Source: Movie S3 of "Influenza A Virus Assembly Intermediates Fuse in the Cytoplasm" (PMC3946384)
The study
The authors use multicolour RNA labelling in fixed cells and a fluorescent virus in live cells to study how the eight influenza genome segments are transported and assembled inside infected cells. The virus, WSN PA-GFP, is influenza A/WSN/1933 (H1N1) with full-length GFP fused to PA, a subunit of the viral polymerase.

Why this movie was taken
It is a long, low-dose recording to follow the fluorescent virus in a cell culture. MDCK (dog kidney epithelial) cells were infected at a multiplicity of infection of 0.1, so only some cells should be infected at first. Green is PA-GFP; grey is transmitted light (DIC), overlaid to show all cells. Single panel, point-scanning confocal, 63x objective, 37°C and 5% CO2. Five slices about 1 µm apart were taken every 10 min; how they were combined for display is not stated. The printed clock runs from 240 to 930 min, and imaging began 4 h after infection. The text says 16 h of imaging, longer than the clock shows. Scale bar 5 µm.

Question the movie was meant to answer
When and where does PA-GFP signal appear in the culture, and how does it change over time?

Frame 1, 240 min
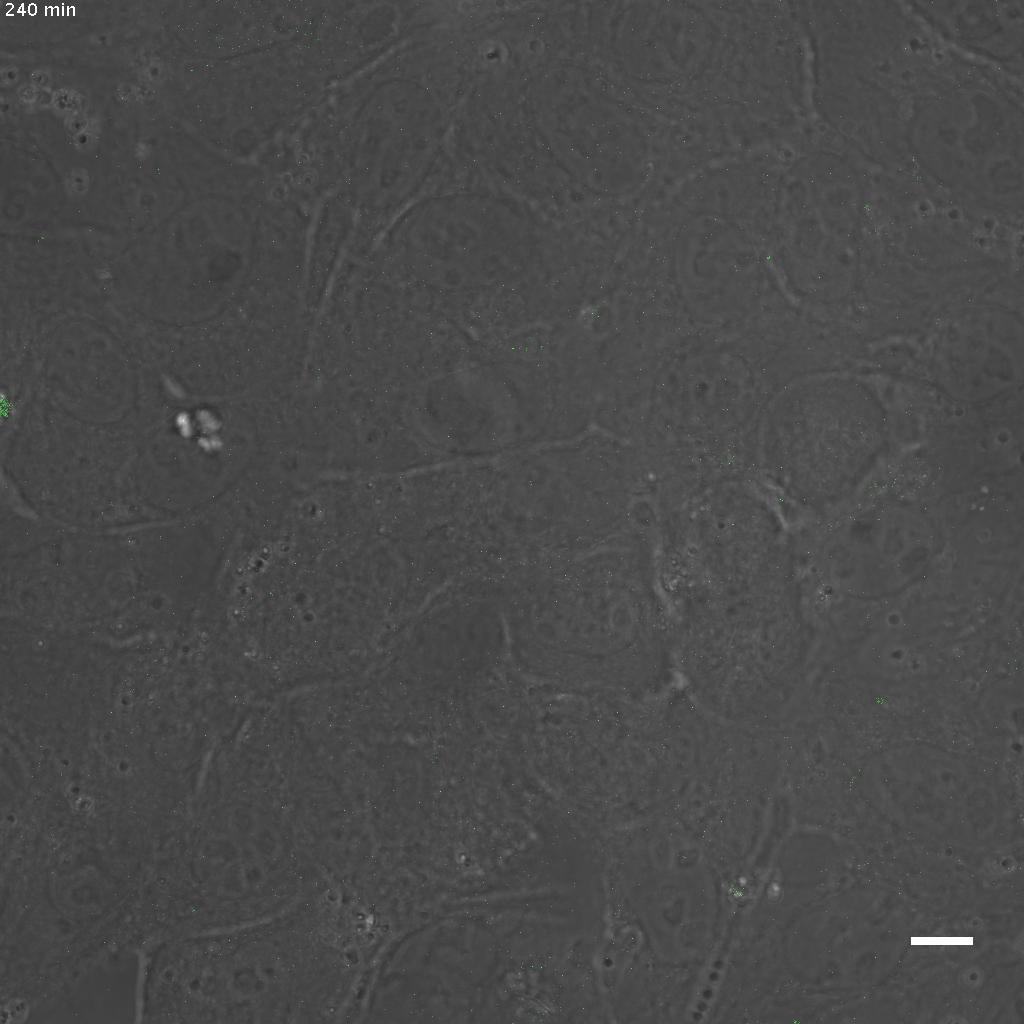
This is a confluent sheet of MDCK kidney epithelial cells, their borders and large oval nuclei with nucleoli visible in DIC, exposed four hours earlier to influenza whose polymerase subunit PA carries GFP. Influenza, unusually for an RNA virus, transcribes and replicates its genome in the nucleus. From other work, newly made PA is imported there with PB1, joins PB2 and, with nucleoprotein, packages each of the eight RNA segments into a ribonucleoprotein (vRNP). The vRNPs are later exported, carried largely on Rab11-positive membranes, and packaged at the apical surface. PA-GFP should therefore report both polymerase build-up in the nucleus and, later, vRNPs in the cytoplasm, though it cannot distinguish free PA from assembled vRNPs.

At a multiplicity of 0.1, roughly one cell in ten should be infected first, leaving most neighbours available for a second round.

At 240 min no cell shows clear nuclear or cytoplasmic PA-GFP. The few signal specks are scattered, some on refractile granules, so they are probably noise or autofluorescence; a small patch at the field's left edge cannot be assigned. The sheet looks intact. Infected cells may already be present: incoming virions carry few PA-GFP copies, and new protein may still be below detection.

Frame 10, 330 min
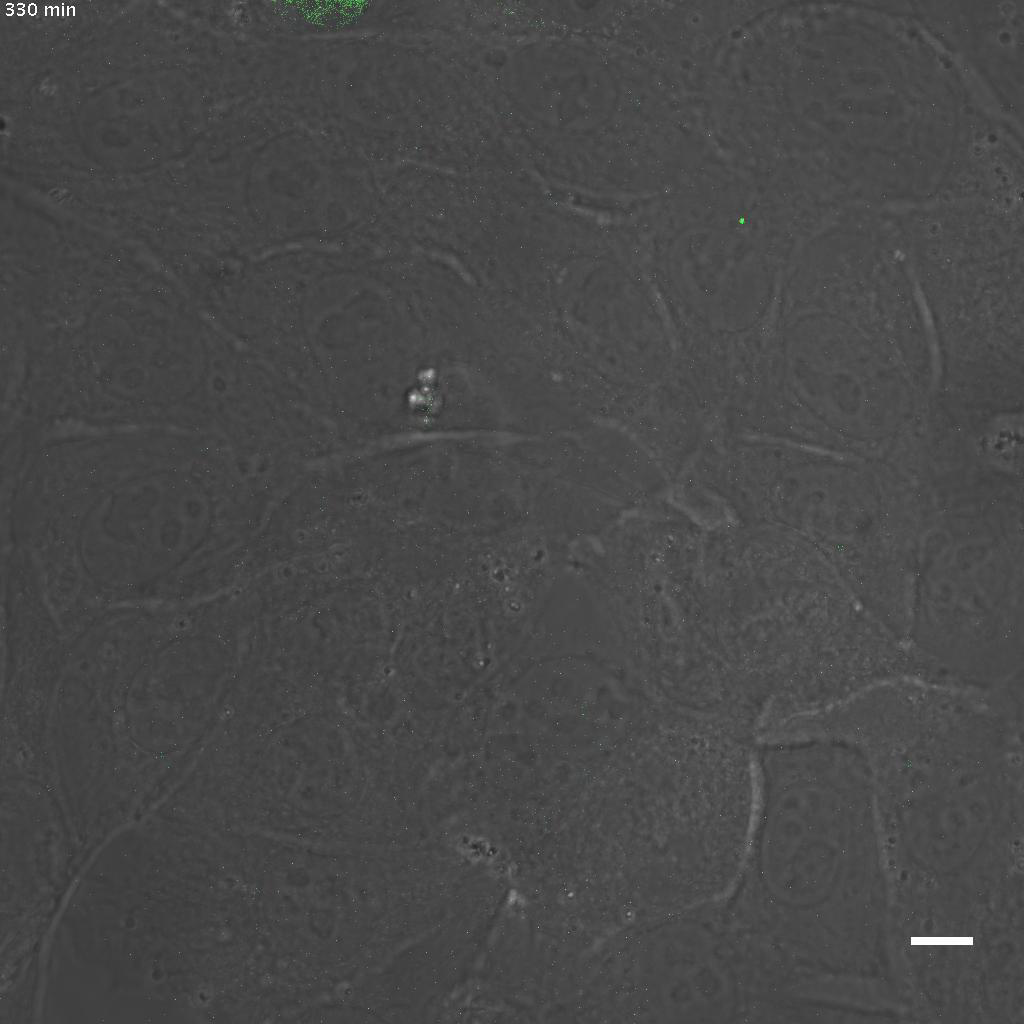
At five and a half hours, one cell probably has enough new PA-GFP to detect. At the upper edge, faint scattered signal from about 280 min has become a dense, rounded patch by 320-330 min. Its smooth outline and micrometre scale suggest part of a nucleus, as expected if new PA is imported faster than vRNPs leave. The field edge cuts the cell off, however, so cell movement into view could account for some of the rise, and its cytoplasm cannot be judged.

The other nuclei in view remain without clear signal, consistent with sparse first-round infection, although weakly expressing cells would be missed. Meanwhile the MDCK sheet is mobile: borders change shape and a granule cluster travels nearly 20 µm, while a small body nearby follows a different path, so stage drift alone cannot explain the motion. The sheet is not perfectly sealed. Smooth, featureless pockets with bright rims open between cells, one near the lower left at 250-300 min and a smaller one at mid-field at 300-320, and then shrink or close; they are probably transient gaps or trapped fluid as cells move.

The small body is the left-edge patch I could not assign: compact, refractile and only about 2 µm across, it is probably fluorescent debris rather than an infected nucleus.

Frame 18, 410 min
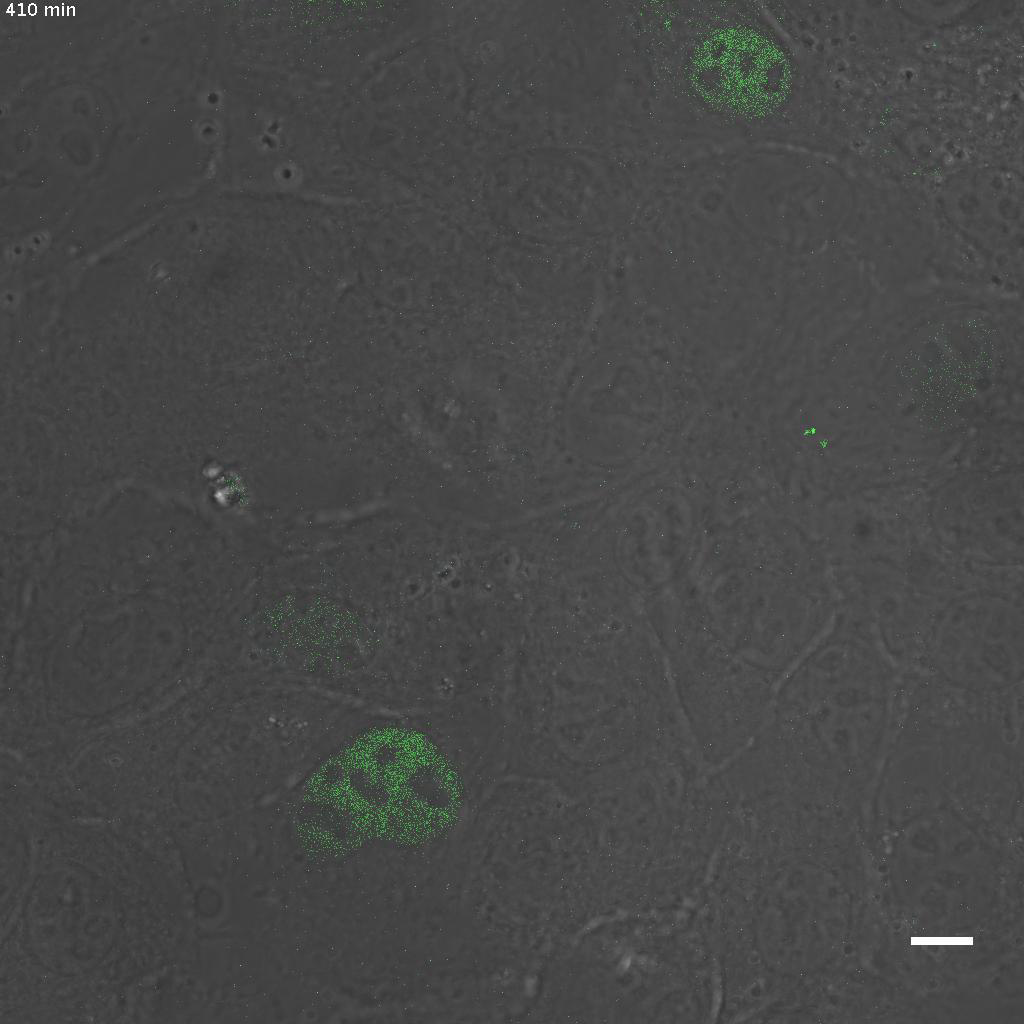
Infected MDCK cells are now building up viral polymerase in their nuclei, each on its own schedule. In the lower cell, a barely detectable nucleus at 340-350 min shows weak PA-GFP by 360 min and roughly ten times that displayed signal by 410. A neighbour and a cell at the right edge become faintly visible only around 390-400 min. Different numbers of infecting virions, entry times or cell states could explain the stagger. A second round is unlikely, because progeny would need time to form, infect and express PA.

The upper-edge cell has migrated into view, confirming that its patch was a nucleus. In both bright cells PA-GFP fills the nucleoplasm but spares large dark bodies, most likely nucleoli. That fits import outpacing export, with polymerase where viral RNA synthesis occurs. The lower cell's cytoplasm is nearly empty. The upper cell has a few grains beside its nucleus at 400-410 min, perhaps the first exported vRNPs, so only large-scale export can be excluded. The paired bright specks on the right, away from any labelled nucleus, remain unassigned.

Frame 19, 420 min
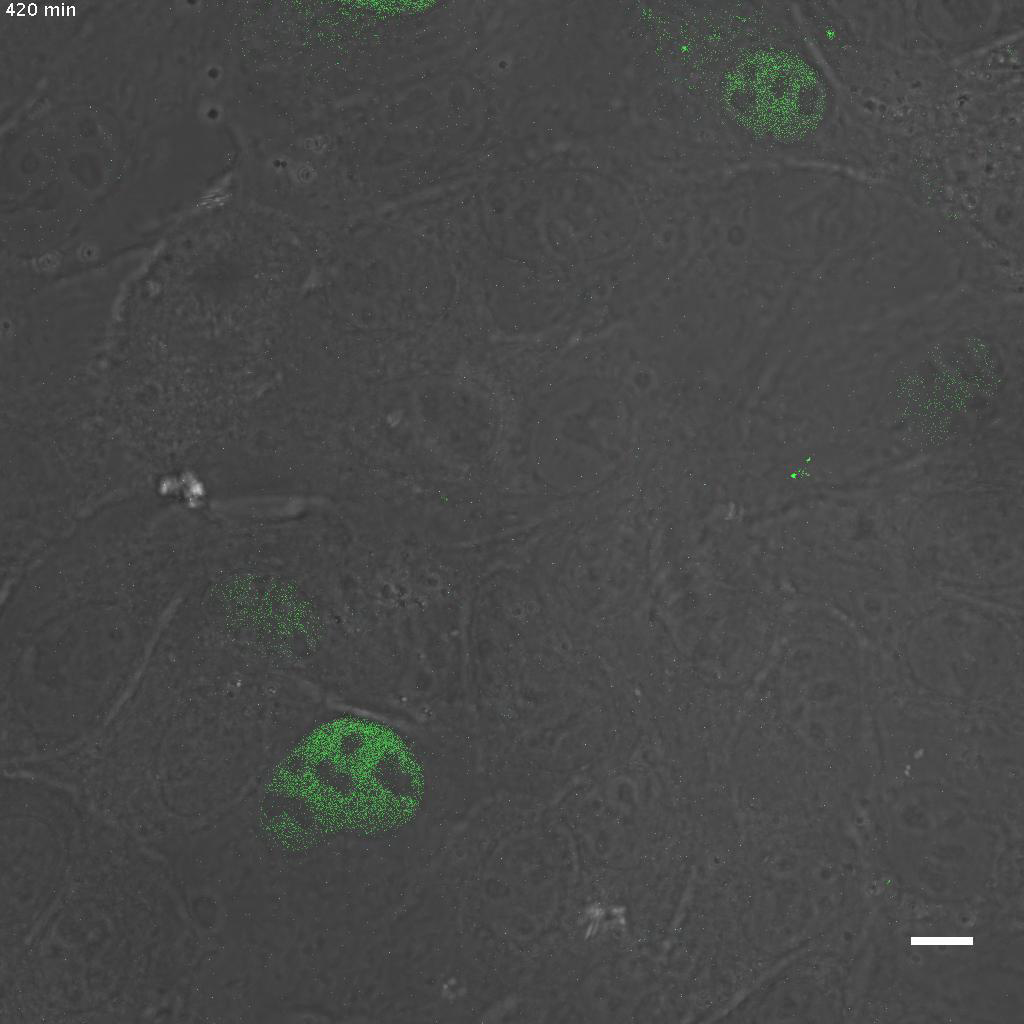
The infected cells now look out of step: one is still filling its nucleus with polymerase while others have PA-GFP in the cytoplasm as well. The lower cell's nucleus is about half as bright again as at 410 min, still sparing the presumed nucleoli and with almost nothing outside it, so import still appears to dominate there.

In the upper cell, the few grains beside the nucleus have become a one-sided field of grainy signal with a few brighter spots. Beside it, another infected cell brings a bright nuclear edge into view, with diffuse cytoplasmic signal below it. Such one-sided, punctate signal would fit exported vRNPs gathering on Rab11 membranes near the microtubule-organizing centre, where vRNPs concentrate in other work [PMC3120830], but newly made PA awaiting import, or signal from an adjoining cell, could look similar.

The two faint nuclei remain weak, yet both nearly double their displayed signal in these 10 min, so import is under way there too. Labelled nuclei shifted a few micrometres in different directions, so the cells are still moving within the intact sheet.

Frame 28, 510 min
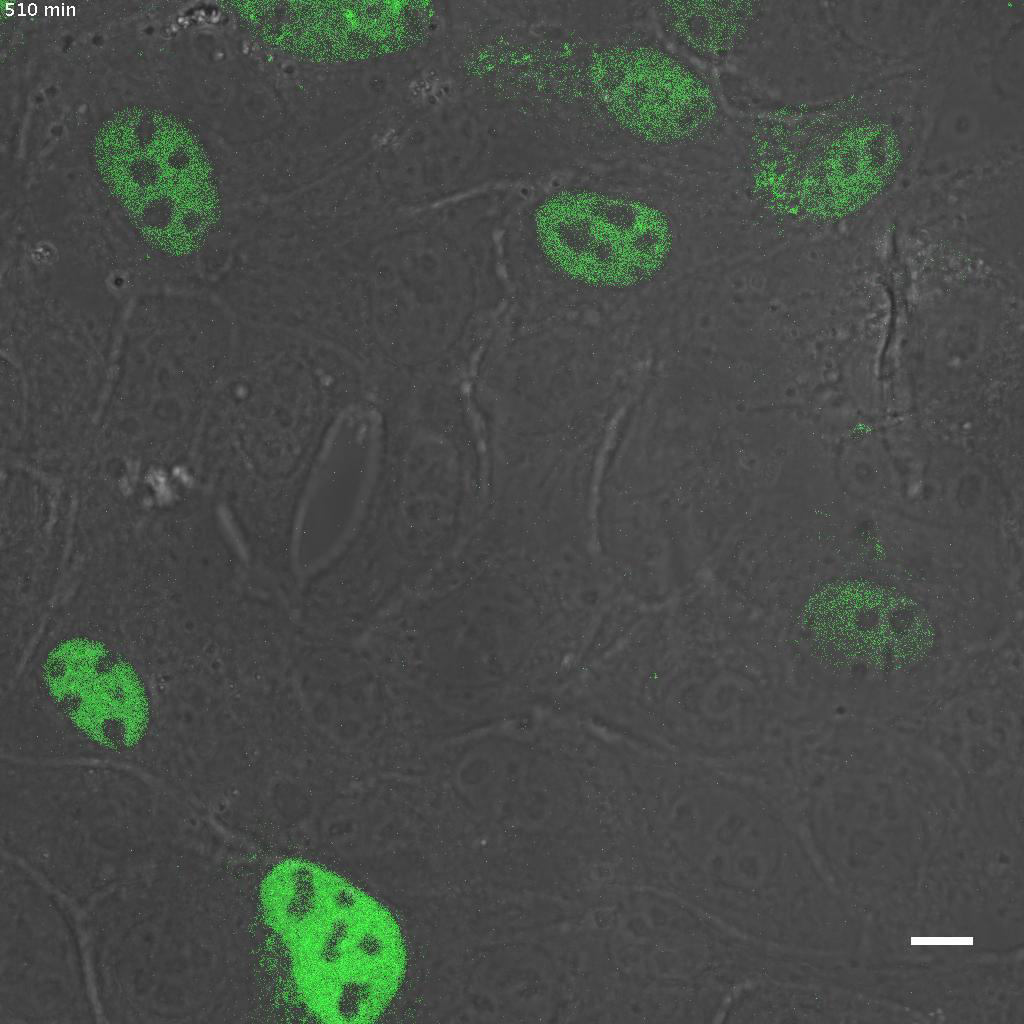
Infection is moving into its export phase cell by cell while new cells begin making polymerase. The lower cell gives the clearest sequence: PA-GFP keeps rising in its nucleus until about 480 min and then levels off, just as grainy signal first appears outside one side, plain by 500-510. A plateau at that moment is what export balancing import would give, although filling could also simply slow.

In the two upper cells, punctate cytoplasmic signal travels with each nucleus on the same side, weakening my adjoining-cell alternative; by 500-510 one has a dense, one-sided cluster, as expected for vRNPs on Rab11 membranes, though neither is labelled here.

The lower cell's neighbour is now strongly nuclear, whereas the right-hand cell gains until 470 min and then stalls. Two previously dark nuclei become detectable at about 440-460 min and fill quickly. They could be late first-round infections; early second-round spread cannot be excluded. Other labelled cells entered by migration, so rising numbers in view overstate new infection.

An unlabelled cell beside the granule cluster may have been shed: a lumpy refractile sphere about 10 µm across is present only at 470 min, and smooth pockets, the larger about 12 µm long, open nearby at 480-500. A passing floating cell is an alternative, and neither event carries PA-GFP.

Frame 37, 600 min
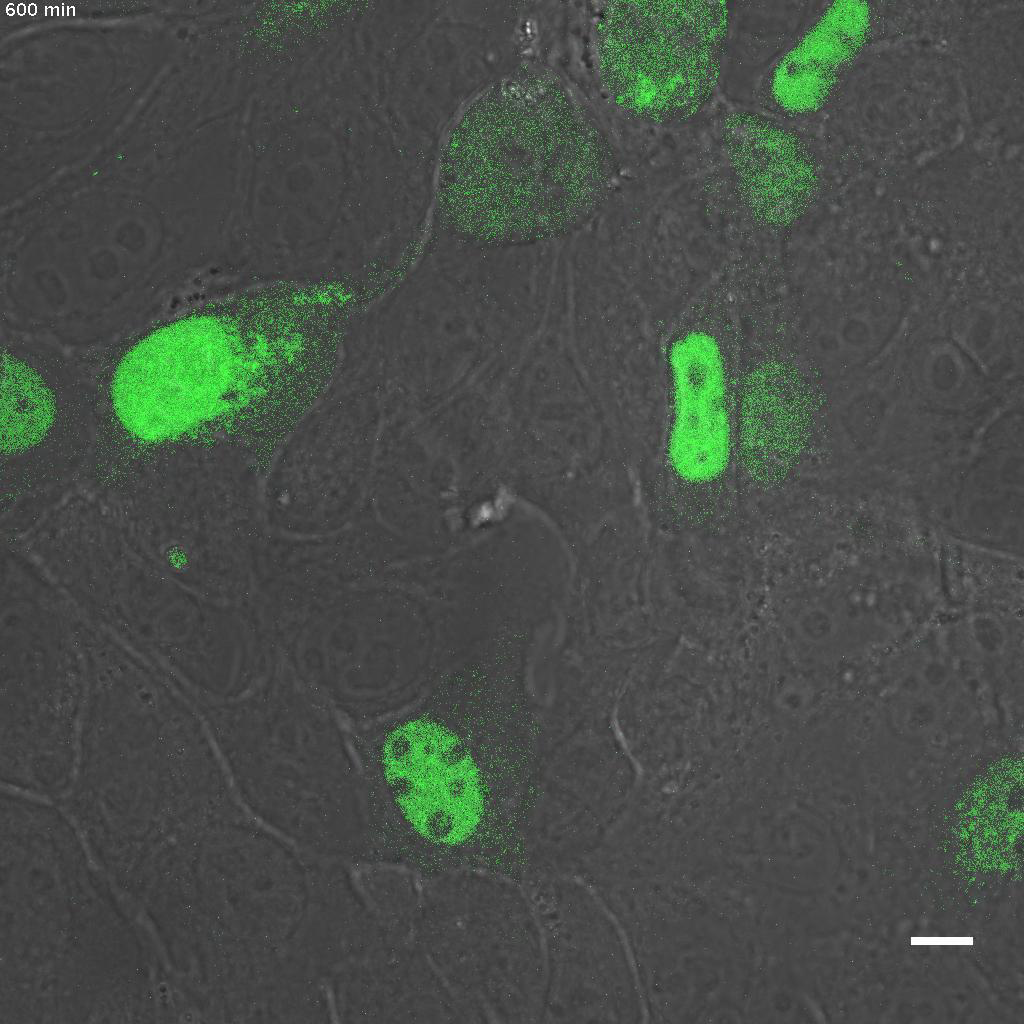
The infected cells diverge further, and not every redistribution of PA-GFP here looks like vRNP export. One cell held sharply nuclear signal around clear nucleolar voids through 580 min. At 590 that signal breaks into a few unequal dense patches, and by 600 the cell is a round profile about 13 µm wide with dilute signal throughout and no nucleolar voids. Such abrupt mixing within 20 min suggests nuclear envelope breakdown as the cell rounds into mitosis, although early death is possible and no chromosomes are labelled.

Export or incomplete import is more gradual in the small-nucleus cell on the left: diffuse cytoplasmic PA-GFP emerges around 540-560 min beside a still bright nucleus. The right-hand cell, stalled earlier, roughly doubles its signal between 540 and 580. A later-stage cell migrates in with an intense nucleus and one-sided puncta reaching into its tapered end, matching the lower cell, which has left view. In the two earlier exporters, puncta become less conspicuous, through dispersal or movement out of focus.

Another nucleus narrows into a dumbbell by 570-580 min but keeps its nucleoli, so crowding or migration probably squeezes it rather than division; greater thickness may contribute to its brightening.

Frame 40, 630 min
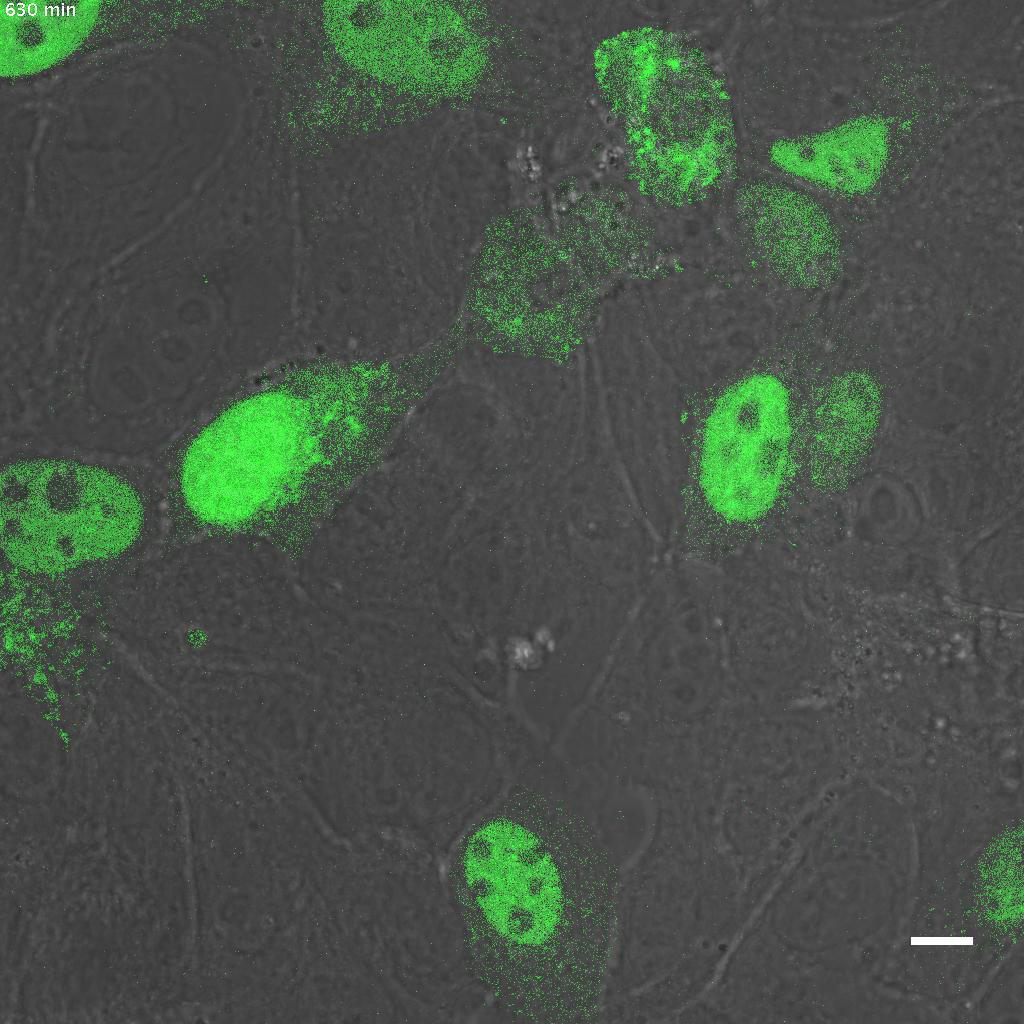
The rounded infected cell probably is dividing: it stays round with dilute PA-GFP through 620 min, with a darker patch near its centre where chromosomes could exclude signal, then by 630 becomes two unequal, irregular lobes. That fits mitosis with cytokinesis and weakens early death, but no chromosomes or reformed nuclei are visible, so collapse or blebbing remains possible. The dumbbell nucleus relaxes to an oval with its nucleoli intact, confirming that it was squeezed rather than dividing. It stays as bright while its profile nearly doubles in area, so its earlier gain was mostly accumulated polymerase.

Elsewhere polymerase is increasingly cytoplasmic. In the upper cell, puncta spread from one cluster to surround a darker interior without nucleolar voids; some of this was revealed as the cell moved into view. This may be a nucleus depleted by vRNP export, but the cell is itself rounded, about 10 µm wide, so a mitotic cell whose spindle region excludes PA-GFP is an alternative. The cell at the left edge shows puncta extending into a tapered process, probably vRNP-carrying membranes along cytoskeletal tracks. The intense cell keeps its one-sided puncta beside an undiminished nucleus, so export need not empty the nucleus quickly. Two more labelled cells simply migrate in, so they are not evidence of new infection.

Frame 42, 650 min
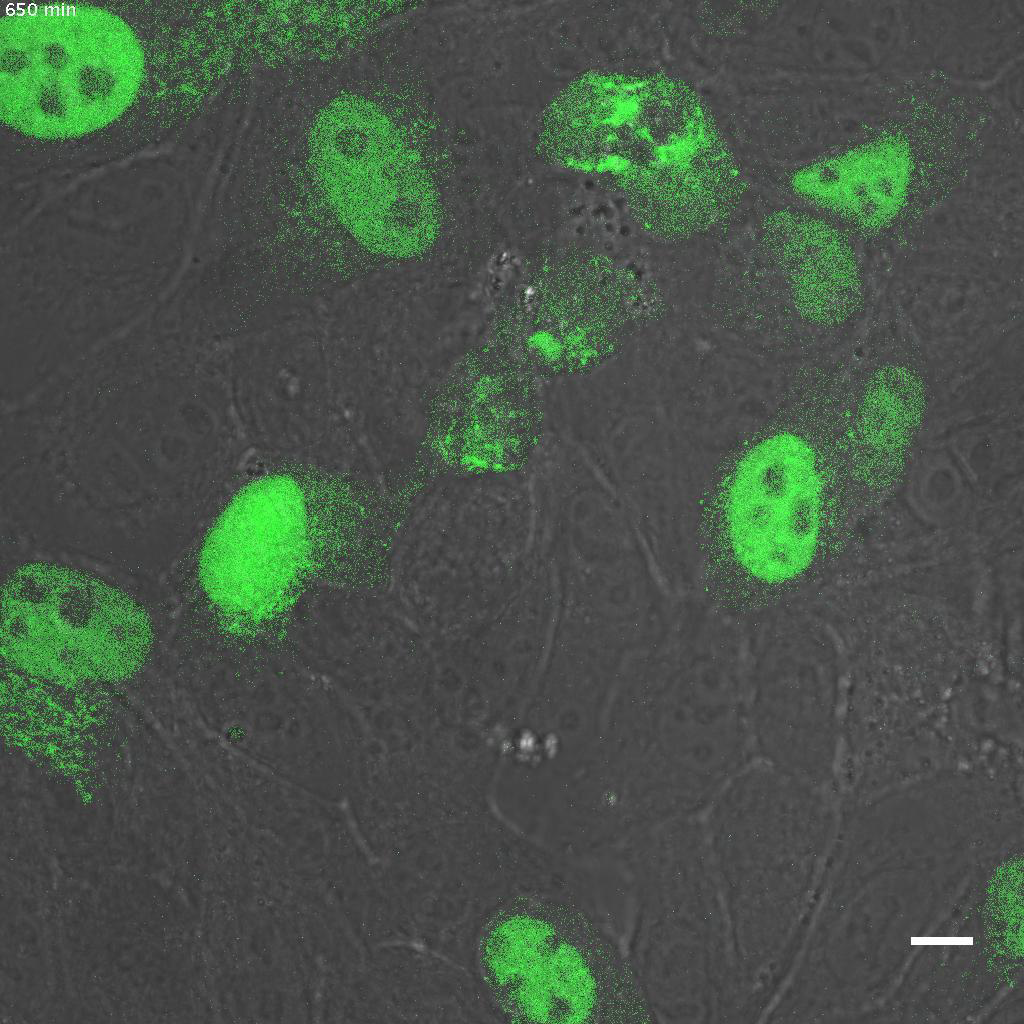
The dividing infected cell now looks more like two daughters: its lobes, still broadly joined at 630 min, draw apart through 640 and by 650 are two compact bodies about 9-10 µm across, with only a narrow junction. Each regains bright PA-GFP clusters, mostly at one edge. That probably reflects vRNPs regathering on membranes after mitosis, and it makes collapse or blebbing less likely. Neither daughter shows a bright re-formed nucleus, so re-import may lag or much of the PA may be held in cytoplasmic vRNPs.

The upper exporting cell bends into two lobes as well, with a cleft on one side at 640-650 min. Its puncta merge within 20 min into dense patches and strands bordering dark voids, mostly in one lobe, leaving the other dimmer and diffuse. Attempted division is possible, as is bending of one cell; Rab11-membrane clustering, contraction or early damage could crowd the puncta.

The intense cell's side cluster becomes diffuse while its nucleus stays bright, with more signal at its lower pole, through redistribution or a focus change. The left-edge cell's puncta align into strands, strengthening the cytoskeletal-track idea.

